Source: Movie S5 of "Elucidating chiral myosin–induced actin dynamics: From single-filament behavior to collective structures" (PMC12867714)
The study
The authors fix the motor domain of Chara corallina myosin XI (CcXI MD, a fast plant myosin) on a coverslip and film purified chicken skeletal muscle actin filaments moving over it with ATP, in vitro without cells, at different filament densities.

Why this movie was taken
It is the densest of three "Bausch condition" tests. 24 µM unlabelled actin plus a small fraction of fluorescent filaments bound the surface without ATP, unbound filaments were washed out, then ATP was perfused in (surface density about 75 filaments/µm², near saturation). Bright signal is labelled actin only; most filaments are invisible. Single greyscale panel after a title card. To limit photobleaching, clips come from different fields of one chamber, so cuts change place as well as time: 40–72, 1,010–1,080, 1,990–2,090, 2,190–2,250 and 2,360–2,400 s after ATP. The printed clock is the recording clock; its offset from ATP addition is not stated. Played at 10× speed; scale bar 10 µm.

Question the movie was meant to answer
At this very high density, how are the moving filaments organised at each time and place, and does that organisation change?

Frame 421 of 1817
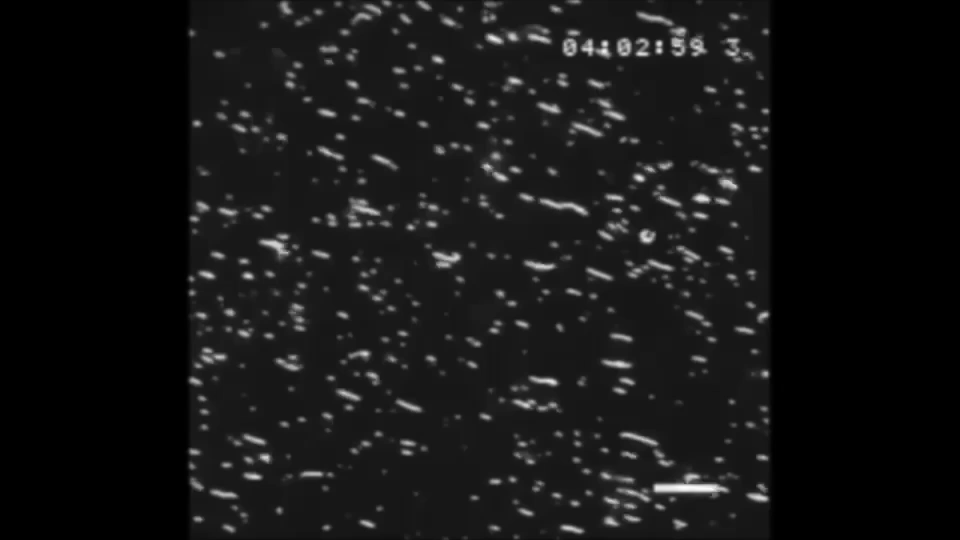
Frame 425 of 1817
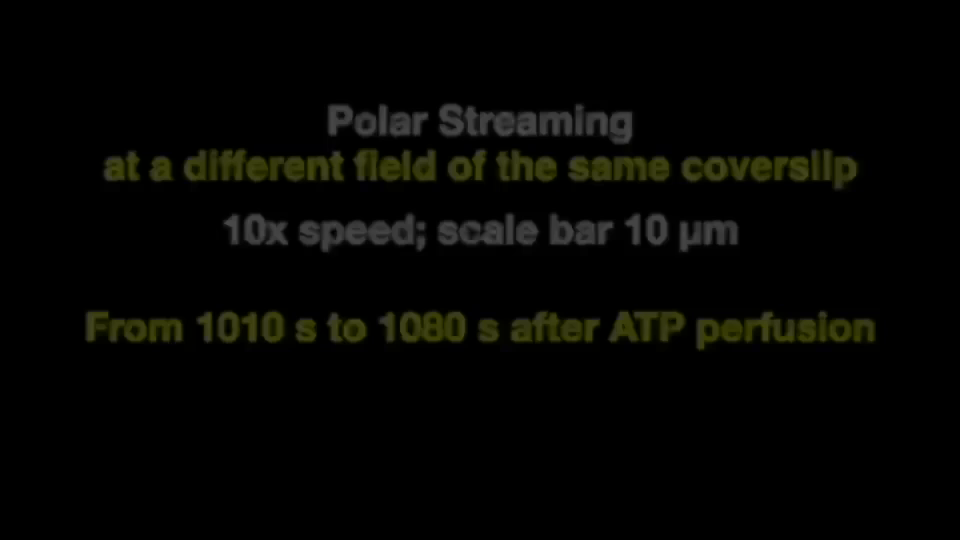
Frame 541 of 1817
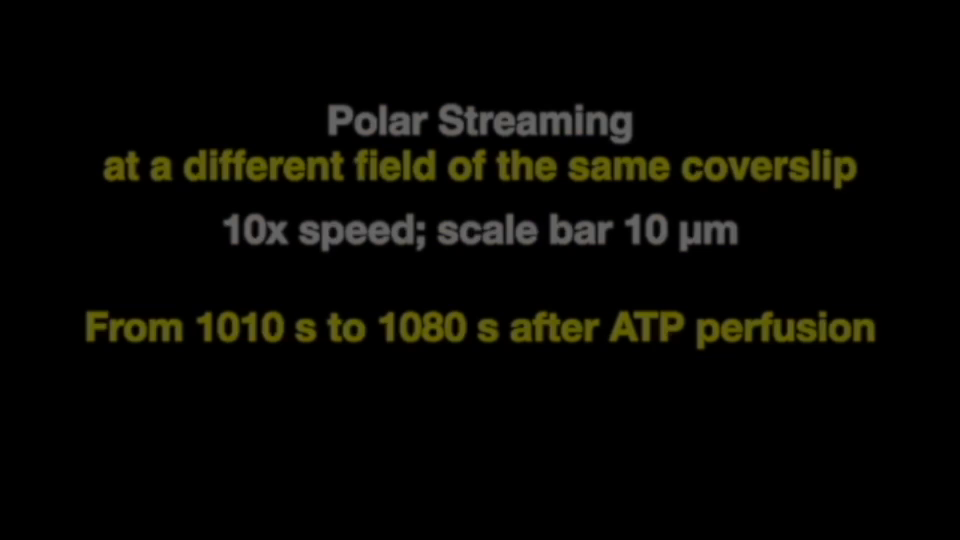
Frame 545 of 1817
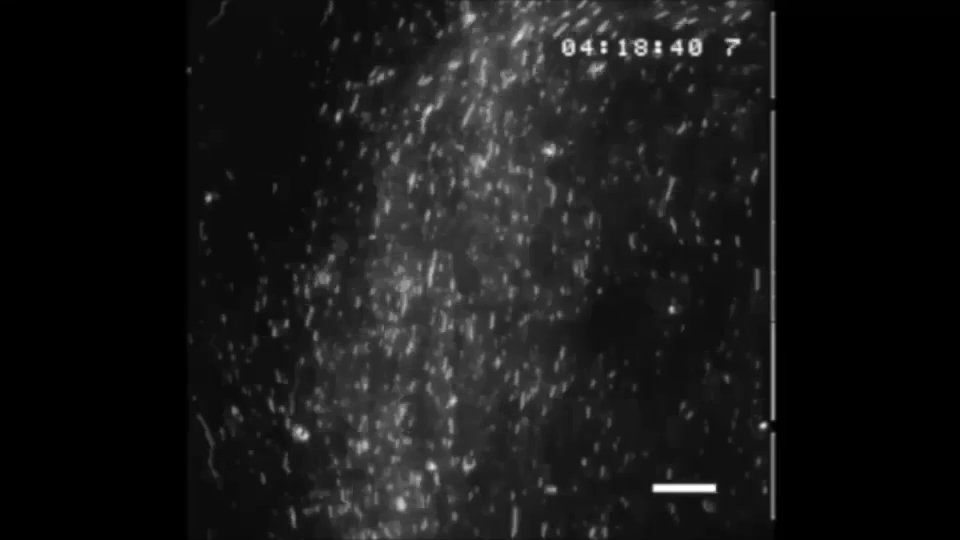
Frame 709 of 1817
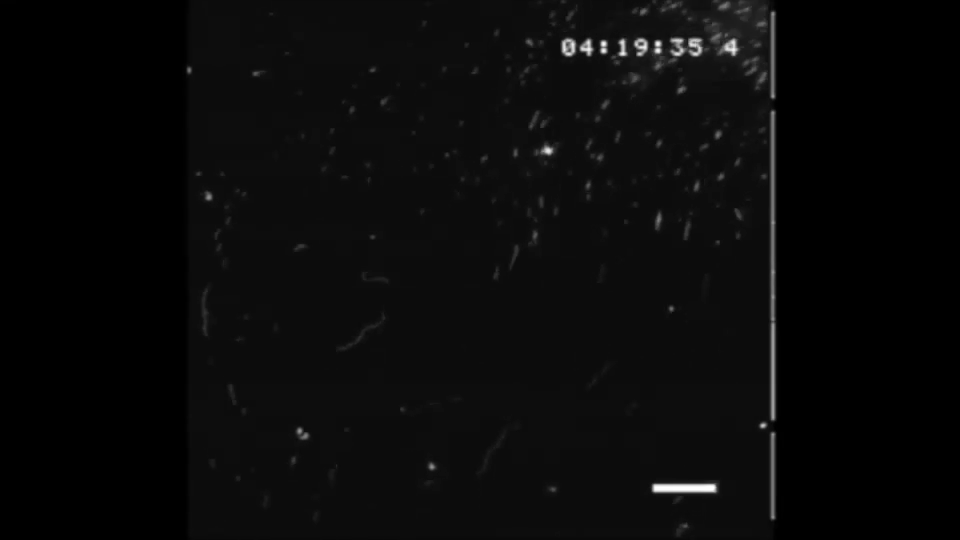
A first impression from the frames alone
One clockwise turning bias appears at three scales, with a radius that grows with the crowd. Lone filaments left behind the first stream mostly curl clockwise as displayed, one of them past 180° on an arc about 4 µm across. Ring walls turn clockwise at a centre-line radius of about 7-10 µm. Both streams bend clockwise with a radius of 100 µm or more. Chance collisions should give rings of both hands, but all six match. Inference: each motor stroke adds a small sideways or twisting bias, and aligned neighbours dilute it, so crowd width sets the curvature. The ordering wide stream < ring wall < lone filament suggests that ring size is a compromise between intrinsic curvature and steric stiffness. Some wake filaments swing anticlockwise, so the bias is noisy.

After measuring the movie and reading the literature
Rings turn clockwise; crowd-set curvature is not shown
All 18 actin rings measured in three movies turn clockwise, as the paper reports, but filaments left behind one passing stream turn less tightly on average than the rings and only one of three streams clearly bends clockwise, so crowd width is not shown to set how tightly filaments turn.

Question: does one clockwise (CW) bias appear in lone filaments, rings and streams, with a radius that grows with the crowd?

First, what is missing. The decisive tests, signed curvature against total local density and the same crowd on a straight-moving motor, cannot be run: most filaments are unlabelled and no such movie is supplied. The substitutes that could be run mostly came out against the idea.

Rings are solid: 6 of 6 here, 8 of 8 measured in S2 and 4 of 4 in S4 turn CW, 18 of 18. This is the paper's own result, as is CW motion of dilute single filaments.

The wake is weak. One filament does curl CW into a U about 4 µm across, but the population does not follow it. Seventeen tracks give +1.8 deg/µm with an interval including zero (8 CW, 4 CCW). The early part gives -1.0; the late part +3.6 [0.6, 7.6], 12 tracks, and long late filaments alone again include zero. The same tracker returns +13.3 deg/µm in dilute S1, 29 CW to 1 CCW of 34 links. Ring walls are near 7 deg/µm, so the wake turns less than the rings: the proposed order fails inside this movie. S1 is another chamber with shorter filaments, so that contrast is not controlled.

Streams: one of three bends steadily CW. Stream 1 gives 0.36 deg/µm, radius about 158 µm, in 39 of 39 frames. Stream 2 is 0.02-0.09 with no dependable sign, and the S4 stream changes sign. The method recovers 5.3-6.6 deg/µm on ring walls. Brighter parts turn less CW in stream 2, as dilution predicts, but more CW in stream 1 and S4.

Inference, untested: wake filaments are probably not lone. Labelling is about 1:1,250, and up to a fifth of the nematic-clip label count remains there. Hidden neighbours, or low motor density (Fig. 1D), could weaken turning.

Fig. S5, the figure of this movie, draws straight arrows on the streams; I found no stream or wake curvature in the text read. The general principle, crowding straightening chiral active filaments, is published for FtsZ (PMC10709145).

Verdict: the ring part is confirmed and already in the source paper; the three-scale, crowd-set curvature is not supported. What is left is a weak, late CW bias in one wake and one CW-bending stream, too few for a claim.

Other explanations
1. Crowd width dilutes curvature (the reader's idea). For: dilute S1 13.3 > ring wall about 7 > stream 1 0.36 deg/µm; stream 2 turns less where brighter; chiral-FtsZ precedent. Against: the wake (1.8-3.6) lies below the ring wall; stream 1 and S4 turn more CW where brighter; stream 2 and S4 have no stable sign. About 0.2 for this movie.
2. Stream bends are chance or history. For: 1 clear CW stream of 3; S4 changes sign. Against: stream 1 is CW in 39 of 39 frames, but those are one stream. About 0.65 for streams.
3. Lower local motor density or a changed surface weakens wake turning. For: Fig. 1D, curvature rises with motor density and some filaments are near or below zero at low density. Against: untested; the late rise within one field is not predicted by a fixed surface. About 0.25.
4. Tracking artefact (every fourth frame, compression, link rule favouring long filaments). For: lengths differ between S1 and S5. Against: same tracker recovers S1; three thresholds agree; S1 long filaments give 15.5 deg/µm (10 links) against 2.5 in long late wake links (22). About 0.1.
5. Mirrored display. Display CW agrees with the paper's stated CW from the objective side in S1, S2 and S4; no independent chiral target.

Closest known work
PMC12867714 (source, opened): same motor and same movie; CW bias of filaments and rings, ring size tied to filament curvature. It does not measure stream or wake curvature.
PMC10709145 (opened by passages; chiral FtsZ, Nat Phys 2023): nearest outside paper. CW-biased trajectories, rings coexisting with low-curvature polar bands, filament curvature falling with density, local curvature plotted against local density. Same principle as the reader's dilution idea; differs in treadmilling FtsZ on a membrane rather than actin gliding on myosin.
PMC5979038 and PMC10646037: search results only, not opened.
Left as new after these: only the weak, late-appearing CW bias of one wake (17 tracks) and one CW-bending stream of three, neither enough for a claim.

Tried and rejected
First polar correlation: a static wobble peak gave spurious 1 µm shifts, replaced by the background-subtracted odd-part test. First filament linking lacked branch and ambiguity filters and gave mean +1.4 deg/µm, 32 CW to 24 CCW of 75 links, some in the dense corner and some counted in both directions; replaced by unique links outside that corner with a per-track bootstrap. Adding the time term (material turning) did not give stream 2 or the S4 stream a stable sign. S1 at 10-frame steps gave one link, so 20-frame steps were used. Ensemble PIV confirmed headings at about 3.6 µm/s in both S5 streams, but some S4 and late stream-2 windows were unreliable. S2 and S4 ring centres were placed by eye. Main frames were decoded only every fourth. No further image test could be run within the call limit.

